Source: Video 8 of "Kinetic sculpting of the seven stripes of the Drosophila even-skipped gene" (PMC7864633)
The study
The authors film transcription of the even-skipped (eve) gene in living Drosophila melanogaster embryos, nucleus by nucleus, and analyse how transcriptional bursting varies over time and position.

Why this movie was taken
It is one of 11 individual datasets used for the analysis. The embryo's father contributes a BAC transgene with the eve regulatory region, in which the coding sequence is replaced by 24 MS2 stem loops and the yellow gene; the mother contributes MCP-GFP and histone-RFP. Red (histone-RFP) marks nuclei. Green is MCP-GFP, which binds the MS2 loops; a green spot in a nucleus is nascent reporter RNA at the transgene locus. There is no experimental perturbation. Single panel: a maximum projection of confocal z-stacks (21 planes, 0.5 µm apart, 63x objective), one stack every 16.8 s, covering part of the embryo along its anterior-posterior axis (about 203 × 51 µm). The printed clock counts minutes of nuclear cycle 14 (nc14), from 0.00 to 50.75. Scale bar 10 µm. Which end is anterior is not labelled.

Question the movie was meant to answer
When and where along the embryo do nuclei transcribe the eve reporter during nc14, and does this change over time?

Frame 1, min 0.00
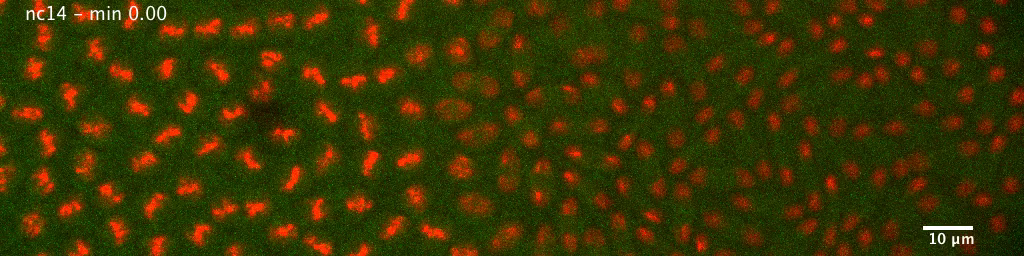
The embryo is a syncytial blastoderm, in which nuclei share one cytoplasm just beneath the surface. In nc14, membranes normally grow down between them to make cells while eve resolves into seven stripes. Maternal gradients and gap proteins supply positional information, and separate eve enhancers read it as local combinations of activators and repressors. The paternal reporter carries this regulatory DNA. As polymerases transcribe its MS2 loops, MCP-GFP gathers on the nascent RNA, so a spot reports current transcription at one locus, not accumulated Eve protein. The experiment asks when each nucleus switches on, and how bursting is tuned to make the stripes.

At clock zero the field is still finishing the thirteenth division, and not in synchrony. Toward one end, chromosomes are packed into bright histone-RFP bars, resembling metaphase plates, spaced widely. Toward the other, smaller and more closely packed nuclei, some paired, indicate that sister chromatids have already separated. A mitotic wave is therefore probably crossing the field, although this single frame cannot show its motion.

No MS2 spots are distinguishable; MCP-GFP is diffuse. This fits transcriptional silence in mitosis, when condensed chromatin excludes most of the transcription machinery and nascent transcripts are aborted. The reporter must restart in each daughter nucleus.

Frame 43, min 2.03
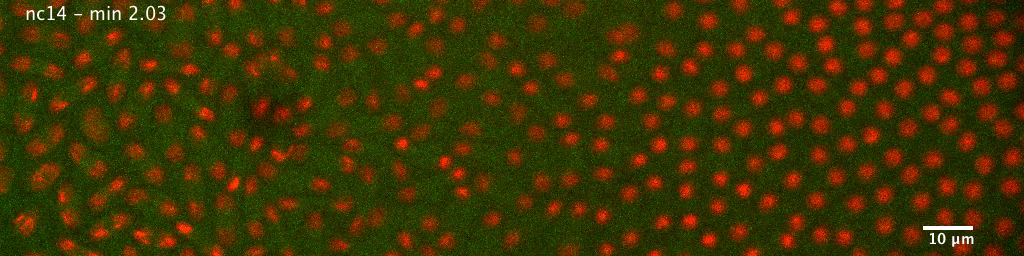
The thirteenth division is nearly finished, and the wave inferred earlier is confirmed: anaphase sweeps from the earlier-dividing end to the other, covering roughly 80 µm in under two minutes. Each histone-RFP plate splits into two daughter chromatin masses within about half a minute. At the last edge a few figures are still separating, and one late pair elsewhere seems joined by a thin chromatin thread, possibly a bridge. Such waves are known to follow from Cdk1 timing differences spread through the shared cytoplasm; locally, cyclin destruction by the APC/C probably releases the sisters.

At the earlier-dividing end, daughter nuclei are now rounder, larger and more evenly spaced, with stronger histone-RFP. Chromatin is probably decondensing as nuclear envelopes re-form, while the cytoskeleton restores the spacing. Between there and mid-field, daughters are already travelling together toward the earlier-dividing end, by about 2 µm every 17 seconds.

No convincing MS2 spots have appeared, even in these oldest daughters, so reporter transcription has not detectably restarted. Nuclei therefore enter nc14 up to about two minutes apart, which could offset their first activation independently of stripe position.

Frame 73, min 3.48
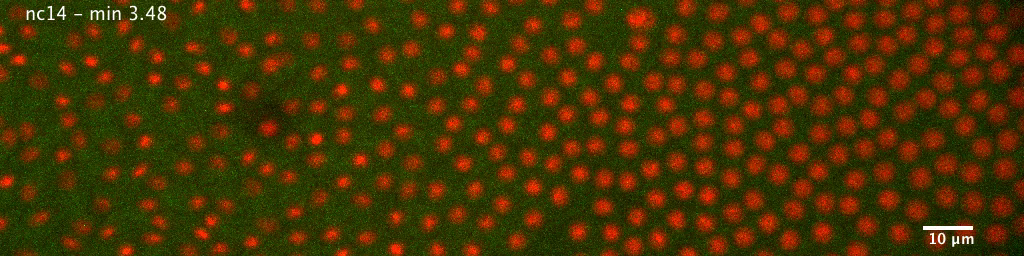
The whole field has now left mitosis, and its nuclei are rebuilding for interphase in the same order in which they divided. At the later-dividing end, elongated and paired histone-RFP masses persist until about minute 3, and only then give way to small, compact daughters. Midway along, daughters become rounder and only begin to grow, while the oldest nuclei have swollen from about 3.0 to 3.4 µm across since minute 2 and are the largest. Decondensing chromatin and import through re-formed nuclear envelopes probably drive this swelling.

Mid-field nuclei also move together about 6–8 µm, obliquely toward the earlier-dividing end. Nearer that end they slow almost to a stop by minute 3.5, while those closer to the last divisions are still moving, so the motion spreads across the field behind the mitotic wave. In other embryos, collective nuclear displacements follow anaphase with the same wave pattern (PMC3813724); that is probably happening here, and uniform whole-embryo drift would not travel in this way.

No MS2 spots are convincing. The oldest nuclei may not yet have restarted the reporter, or too few loops may have been transcribed to detect.

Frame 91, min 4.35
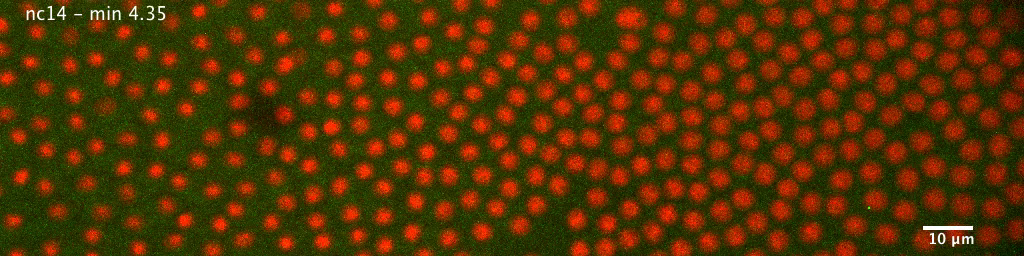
The reporter has probably restarted in its first nucleus: a faint MCP-GFP point at minute 4.06 lies at the edge of a nucleus in the earlier-dividing region and is sharp by 4.35, having moved about 1 µm with that nucleus. The same locus has therefore brightened between two stacks, as expected if polymerases are still entering and more MS2 loops are being made. Two stacks cannot fully exclude an MCP-GFP speck, so longer persistence is the test. It is not yet a stripe, and most of the oldest nuclei remain silent, so nuclear age alone does not guarantee activation.

The youngest daughters, still irregular at the start, become round and larger, as decondensation and nuclear import probably continue.

Nuclei also converge. Those at the later-dividing end and just inside it shift about 2–4 µm toward the earlier-dividing end, while many older nuclei move about 2–3 µm the opposite way, crowding the zone between them. Opposite motions make whole-embryo drift an insufficient explanation and favour cytoplasmic or cortical flow, perhaps driven by relaxing actomyosin.

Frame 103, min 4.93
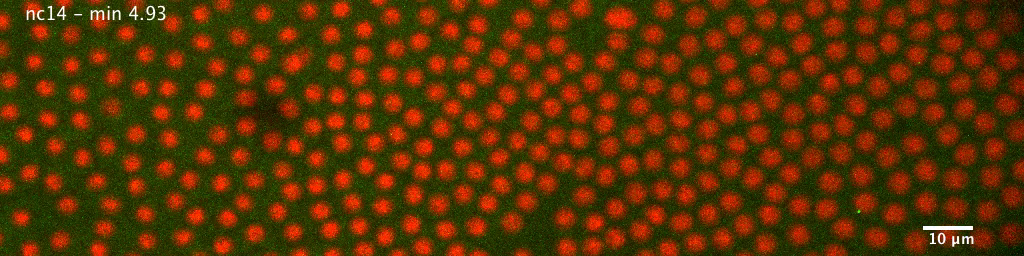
The reporter has very probably restarted in the first nucleus. The MCP-GFP spot passes the persistence test: it stays bright for more than half a minute and travels about 2 µm with its nucleus, keeping its place at the nuclear edge. A drifting speck would be unlikely to do that, so polymerases are probably loading onto a peripheral locus. A second, much fainter candidate appears among the old nuclei from minute 4.64, but isolated faint points elsewhere are not convincing. Neighbours of similar age remain silent, consistent with chance in promoter activation, though one nucleus cannot reveal a stripe.

Youngest daughters keep swelling and rounding. Convergence continues, with later-dividing nuclei moving 1.5–2 µm inward. Mid-field nuclei have reversed and now move about 1.3 µm toward the later-dividing end with the older ones, so the meeting zone has shifted that way. This reversal fits an elastic recoil or a returning flow following the mitotic wave, although its source is not visible.

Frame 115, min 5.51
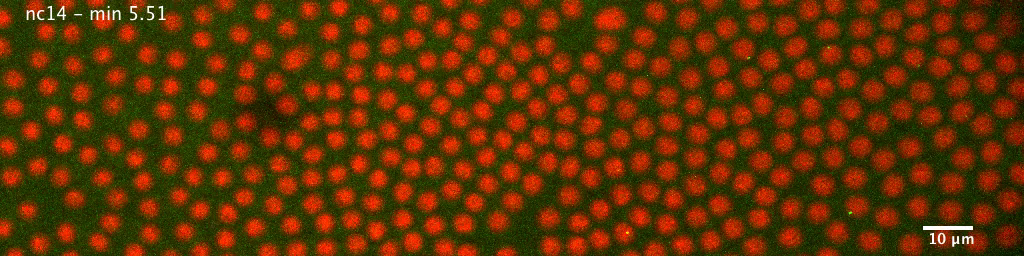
The eve reporter is switching on in more nuclei, one at a time rather than as a front. The first nucleus still carries its peripheral MCP-GFP spot, now for over a minute, so its promoter is probably loading polymerases repeatedly or in one sustained burst. A second spot appears in the older region at minute 5.22 and stays with its nucleus. A third, nearer mid-field, is faint at 5.22 and clearer by 5.51, as expected while polymerases accumulate. One or two other points have yet to persist.

All convincing spots lie in the earlier-dividing half. Longer time since mitosis could explain this, but position along the axis is confounded with age. Most equally old neighbours remain silent, suggesting stochastic activation; no stripe is recognisable.

Mid-field nuclei now move 2–3 µm toward the later-dividing end, faster than before, while nuclei at that end move about 1–2 µm inward and sideways. The meeting zone therefore shifts further that way, supporting a returning flow or recoil.

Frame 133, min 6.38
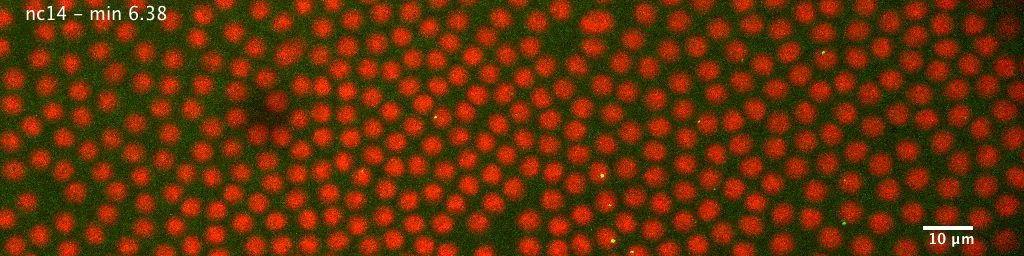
The eve reporter is being activated faster, and no longer only in the oldest nuclei. Convincing MCP-GFP spots rise from about five to about thirteen in under a minute, while the first nucleus has kept its spot for over two minutes. A faint candidate just on the older side of mid-field stays with its nucleus and brightens strongly, as expected if successive polymerases fill the gene. Another, further toward the older end, stays dim, so loading probably differs between nuclei.

Two spots appear at minute 6.09 in the younger half and persist, weakening the idea that nuclear age alone confines activation. Four active nuclei now lie within a narrow band across the axis near mid-field. This could seed a stripe or be a chance cluster, as most neighbours are silent.

Mid-field nuclei move about 3–4 µm further toward the later-dividing end, whose outermost nuclei stop and turn near minute 6. Each place has now reversed about 4.2 minutes after its own anaphase, so the turn crosses the field at about 46 µm per minute, as the mitotic wave did. The return is therefore tied to local cell-cycle time, like the post-anaphase displacements seen in other embryos (PMC3813724), rather than to one field-wide push.

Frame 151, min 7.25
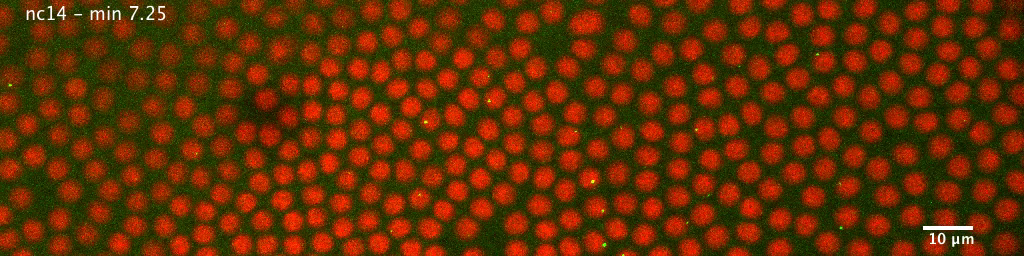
The eve reporter keeps switching on in scattered nuclei, now along nearly the whole field. A nucleus on the younger side of mid-field shows a faint MCP-GFP spot at minute 6.67 that brightens by 7.25, probably as polymerases fill the gene. A second appears by 6.96 at the extreme later-dividing edge and persists, further weakening nuclear age as the limit on activation. Several fainter points arise only at 7.25 and need to persist.

Active loci also diverge. The strongest nuclei in the narrow band stay bright, while the younger-half spot seen at 6.38 dims with fluctuations and one in the older half weakens. Promoter loading may be slowing there, though focus can also affect faint spots. The band persists, but new activity outside it gives no stripe; eve is known to start broadly before refining.

The return flow is braking: mid-field nuclei move about 2 µm toward the later-dividing end, mostly in the first half of the interval. The sudden histone-RFP dimming at that end is probably a focus shift, not chromatin loss.

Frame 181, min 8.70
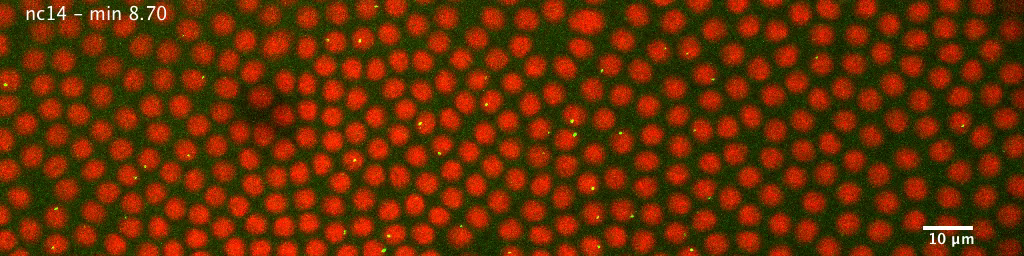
The eve reporter is now activating quickly. Convincing MCP-GFP spots have about doubled since minute 7.25, and many new ones lie in the younger, later-dividing half. Two neighbouring nuclei there light up by minute 7.83 and stay on. Another goes from barely detectable at 8.12 to bright at 8.41, so several polymerases probably entered in quick succession. The oldest end has only a few spots, so time since mitosis now predicts activity poorly.

The first nucleus to switch on meanwhile goes quiet: its spot weakens from 7.54 and is nearly gone by 7.83, after almost four minutes, while its dimmer neighbour persists. Its promoter has probably stopped loading, and the polymerases already on the gene have run off.

The mid-field band gains nuclei: two adjacent loci appear by 7.83 and brighten, beside its persistent bright nucleus. Local activators may favour this band, but scattered activity on both sides still makes it no stripe.

Histone-RFP recovers at the later-dividing end, supporting the focus explanation. Restored focus may also reveal faint spots there, but cannot explain the abrupt one. Most nuclei now move only about 1–1.5 µm or less, so the return flow is nearly spent.

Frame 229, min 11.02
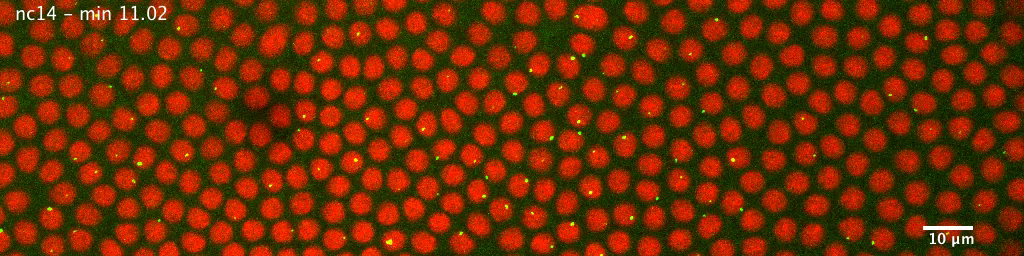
The eve reporter is spreading across the whole field: MCP-GFP spots roughly double again, and the oldest end, sparse in the last note, now has a dozen or so. Its scarcity was therefore partly a delay, not lasting silence. The first nucleus ever to switch on, dark since about 7.8, regains a spot at the same rim by 10.15. Most nuclei still lack a spot, and although the mid-field band remains densest, activity on both sides leaves no stripe.

Loci in and beside that band also look like bursting promoters. One nucleus loses its spot by minute 9.86, stays dark at 10.15, shows a faint spot at 10.44 and is bright at 11.02. Its promoter probably stopped loading long enough for polymerases to run off, then restarted. A close neighbour goes dark by 9.28 and shows at most a trace at 11.02, while a third fades gradually. Another locus stays faint until 9.28 and is strong by 9.86. Two bright neighbours persist throughout, so a shared focus change cannot explain these differences; promoters probably switch independently, even where nuclei share similar inputs.

Tracked nuclei shift only about 1 µm, so the return flow is essentially over.

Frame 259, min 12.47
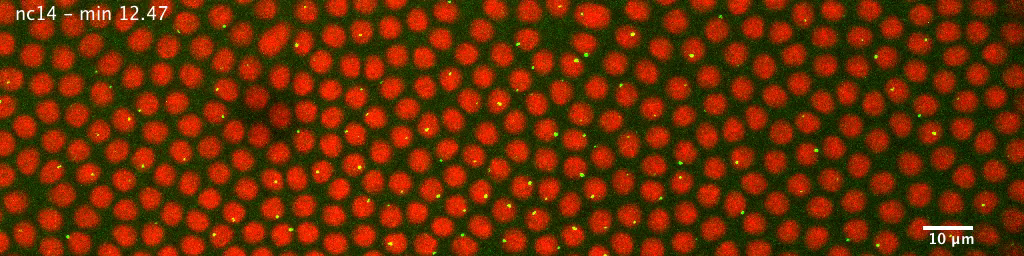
The eve reporter has entered a phase of turnover: some loci switch on while nearby ones switch off. Gains still exceed losses, so active nuclei increase by about a quarter in under a minute and a half, reaching some 40% of the field. In the mid-field band, one nucleus with no spot at 11.02 shows a faint MCP-GFP spot at its edge by 11.31, brightens until about 11.89, then stays bright. Polymerases probably loaded steadily until release at the gene's end balanced new entry.

The opposite occurs a few nuclei away: a bright spot fades progressively and is barely visible by 12.18. That gradual loss fits run-off of polymerases already on the gene after loading slows or stops. Another neighbour stays strong until about 11.89 and weakens afterwards, while other bright loci persist, again favouring independent promoter switching over a shared focus change.

Activity remains scattered on both sides of the band, with no sharp boundary or stripe, so stripe-specific repression is probably not yet dominant. Nuclei barely move.

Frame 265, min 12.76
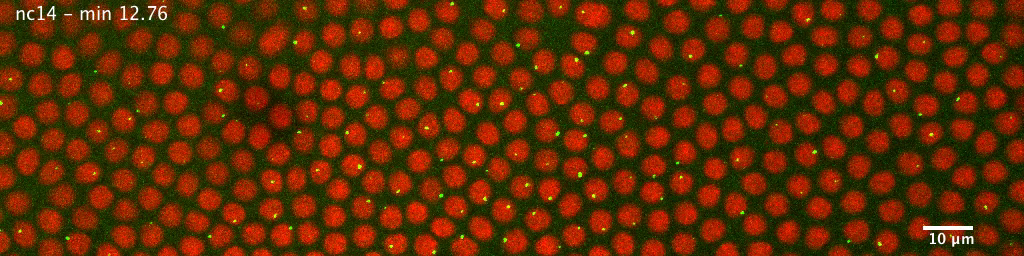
Many loci change together in these 17 seconds, and focus probably explains more of it than promoters do. Across the field about three MCP-GFP spots strengthen for each one that weakens, whereas gains and losses were balanced in the stacks just before. Some nuclei on both sides of the band and within it go from nearly dark to bright at once. Histone-RFP dims in the same stack, most strongly toward the later-dividing end, so the imaged depth has probably changed and brought some loci better into view. Independent promoters would be unlikely to start together, and a single step this large should not be read as a wave of bursts.

The opposite also happens: a clear spot at a nuclear rim near the later-dividing end disappears, although the surrounding nuclei hardly move. That is faster than expected if a well-loaded gene had to wait for its polymerases to finish, since elongation through the reporter probably takes minutes. The locus either carried few polymerases and dropped below detection, or left the imaged depth.

Active nuclei remain densest around mid-field but lie on both sides, with silent neighbours throughout, so there is still no resolved stripe.

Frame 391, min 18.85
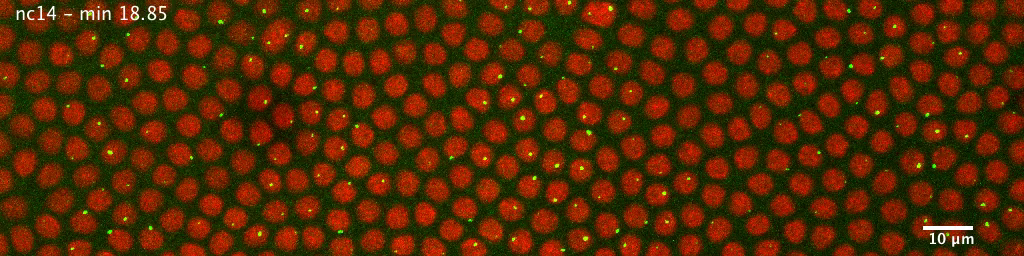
The eve reporter is beginning to resolve into domains: active nuclei grow more numerous toward both ends of the field, while MCP-GFP spots thin out on either side of the mid-field band. This is the first sign of interstripes, though the edges are ragged and the domains still broad, so individual stripes cannot be identified.

On one flank of the band, the silencing can be followed nucleus by nucleus. One locus switches on by 13.63, weakens by 16.82 and is dark by 17.69; a neighbour lights up by 14.79, peaks around 15.66–16.82 and is gone by 18.85; several others also go dark. Nuclei nearer the band's centre stay bright throughout, and one there switches on at 15.66. Histone-RFP dims slightly at the end, but a focus change cannot explain this sorting by position.

Probably, gap repressors are accumulating on the flank and lowering its chance of restarting after each burst, while existing polymerases run off. Reactivation could still occur.

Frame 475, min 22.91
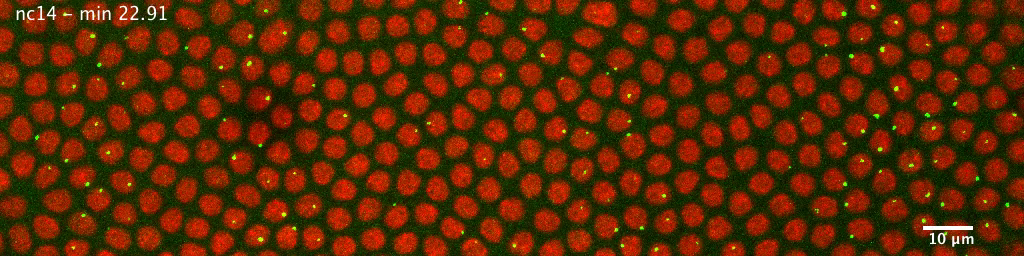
The eve reporter is being switched off through the centre of the mid-field band and on its later-dividing side while it strengthens near both ends, so the pattern is rearranging rather than simply sharpening. Active nuclei at the band's centre fall from about four in five to one in three, mostly between about minute 19.4 and 22.9, and a wide quiet gap opens on the later-dividing side. The band's other flank is spared: roughly three nuclei in five there stay active, so the activity peak ends up about 16 µm nearer the dense end. Histone-RFP stays strong, so lost focus is an unlikely cause. Probably local activation falls or gap repression rises, and fewer promoters restart as polymerases run off.

Near the later-dividing end, one nucleus goes from a faint spot at 19.43 to a bright one by 20.88 and stays on, and several neighbours also light up. Another loses its spot by 20.88 and recovers by 22.04, as expected of bursting. The opposite end now has the densest activity, bordered toward mid-field by a nearly silent zone. These domains remain too ragged to identify as particular stripes.

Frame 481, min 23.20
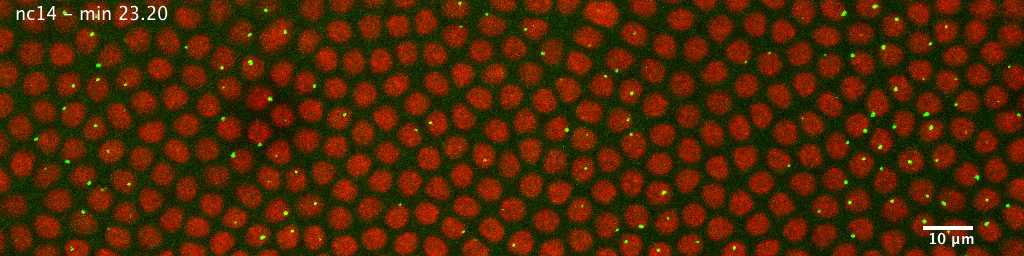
The eve reporter's pattern holds over these 17 seconds: activity remains densest at one end, next to the nearly silent zone, and sparse in much of the mid-field band. In the dense domain, almost all the same nuclei keep their MCP-GFP spots, each at about the same place in or beside its nucleus, and at least two silent nuclei among them stay dark. Two loci near the domain's edge that have been fading for about a minute weaken again, and one of them reaches the limit of detection, as expected when polymerases run off without replacement. Another locus, dark until about a minute ago, clearly strengthens, so loading has probably just begun there. Histone-RFP dims slightly in this stack, so smaller changes could be noise or focus.

This stability is expected. From other work, polymerases need minutes to cross such a reporter, so a spot sums loading over that time and only a few can enter or leave in 17 seconds. The silent nuclei among active ones suggest that, even inside a domain, promoters are not all on together, probably because each switches by chance.

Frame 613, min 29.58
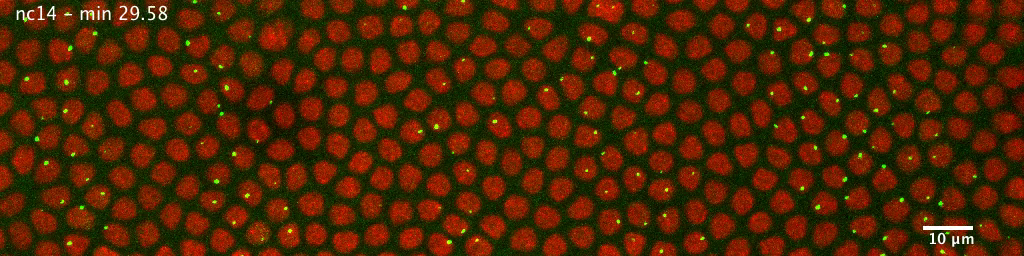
The eve reporter is consolidating into five bands across the axis, with centres about 30–50 µm apart, as loci rekindle on the later-dividing side of mid-field. One nucleus there loses its MCP-GFP spot by 25.23, regains it by 27.26 and is bright by 28.42; a nucleus silent through 27.26 is strong at 28.42, while another close by is dark by 29.58. Restarts alongside a switch-off suggest that each promoter still bursts independently, with a higher local chance of activation. About six in ten nuclei in this rekindled zone are now active, so the loss seen there at 22.91 was not permanent. The centre of the old band instead keeps darkening, to about one nucleus in eight, and becomes the gap between two bands.

The dense domain now extends toward mid-field into part of the formerly near-silent zone, while activity thins on its far side; near the opposite end, two bands flank a quiet gap. Nuclei barely move, so these shifts are changes in which nuclei transcribe, probably driven by moving gap-protein boundaries. Eve stripes are known to shift anteriorly (PMC5633203), and the dense domain's shift toward the later-dividing end suggests that this end is anterior.

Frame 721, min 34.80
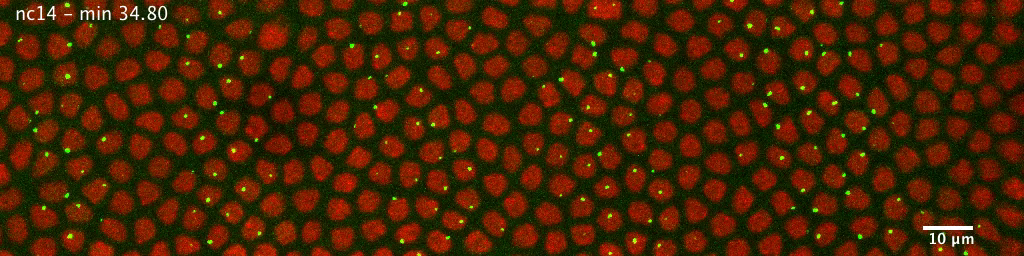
The eve reporter's five bands are filling in and moving, with centres about 30–40 µm apart. In the authors' promoter-state rendering of this dataset they are stripes 3 to 7, counted from the later-dividing end, which is therefore anterior; the dense domain is stripe 7. The rekindled band now holds many active nuclei, about three in four. Nuclei barely move, yet loci on the posterior flank of stripe 7 go dark while dark nuclei just anterior to several bands switch on. Repression is probably silencing one flank while activation or relief of repression recruits the other, as known for anteriorly shifting Eve stripes (PMC5633203).

Near the anterior end, promoters still burst within a forming band. One nucleus, dark until 30.45, gains an MCP-GFP spot by 31.32, stays bright to 33.93 and is dark by 34.80. A neighbour loses its spot by 31.32 and regains it by 33.06; another fades while two strengthen. Interstripe nuclei beside them stay silent almost throughout. Stripes thus probably emerge from position-dependent odds of bursting, rather than from synchronous, continuous transcription inside each stripe.

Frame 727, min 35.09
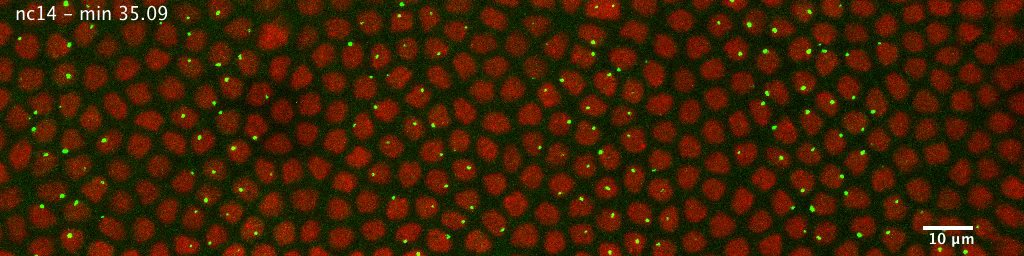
The eve reporter's bands hold over these 17 seconds, and the border between an interstripe and the band near one end stays in place. On the band side, the same dozen or so nuclei keep their MCP-GFP spots, each at nearly the same site in or beside its nucleus, while the adjoining interstripe nuclei all remain dark. The border is already only about one nucleus wide, so neighbours probably read repressor levels that differ enough to set very different odds of initiation.

At that border, one nucleus's faint spot at its rim becomes somewhat stronger, whereas a dim locus deeper in the band weakens further. Polymerases may be entering the first and running off the second, but single-step changes this small could also be noise or focus, especially as histone-RFP dims slightly. Neither yet counts as a burst starting or ending. The nuclei shift together by less than half a micrometre, too little to alter the pattern.

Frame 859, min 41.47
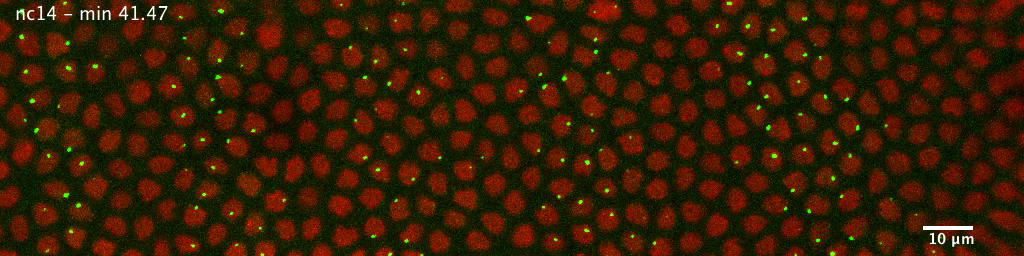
The eve reporter's bands are moving through the nuclei, all toward the later-dividing end, while promoters within and at their edges still switch individually. In the rekindled band, the flank facing the dense domain falls from about three active nuclei in four to one in three, while its opposite flank gains nuclei. The next band likewise thins on its flank toward the dense domain and recruits on the other. The dense domain's outer flank retreats further, although dim histone-RFP makes sparse spots there weaker evidence. The centres shift about 3–5 µm here, more than the nuclei, which move about 1 µm or less over most of the field. Gap repressors are probably lowering the odds of restarting on one side as they recede on the other.

The border described at 35.09 is less fixed than it seemed: a dark nucleus beside it lights up by 38.28 and is bright through 41.47. Meanwhile, another edge nucleus dims from 37.12 and is dark by 39.15, as expected if loading stops and polymerases run off. Deeper in the band, a weak locus strengthens by 38.28 and stays on, while several neighbours remain active. Edges thus change because individual promoters switch, probably where repression is intermediate, not because cells cross them.

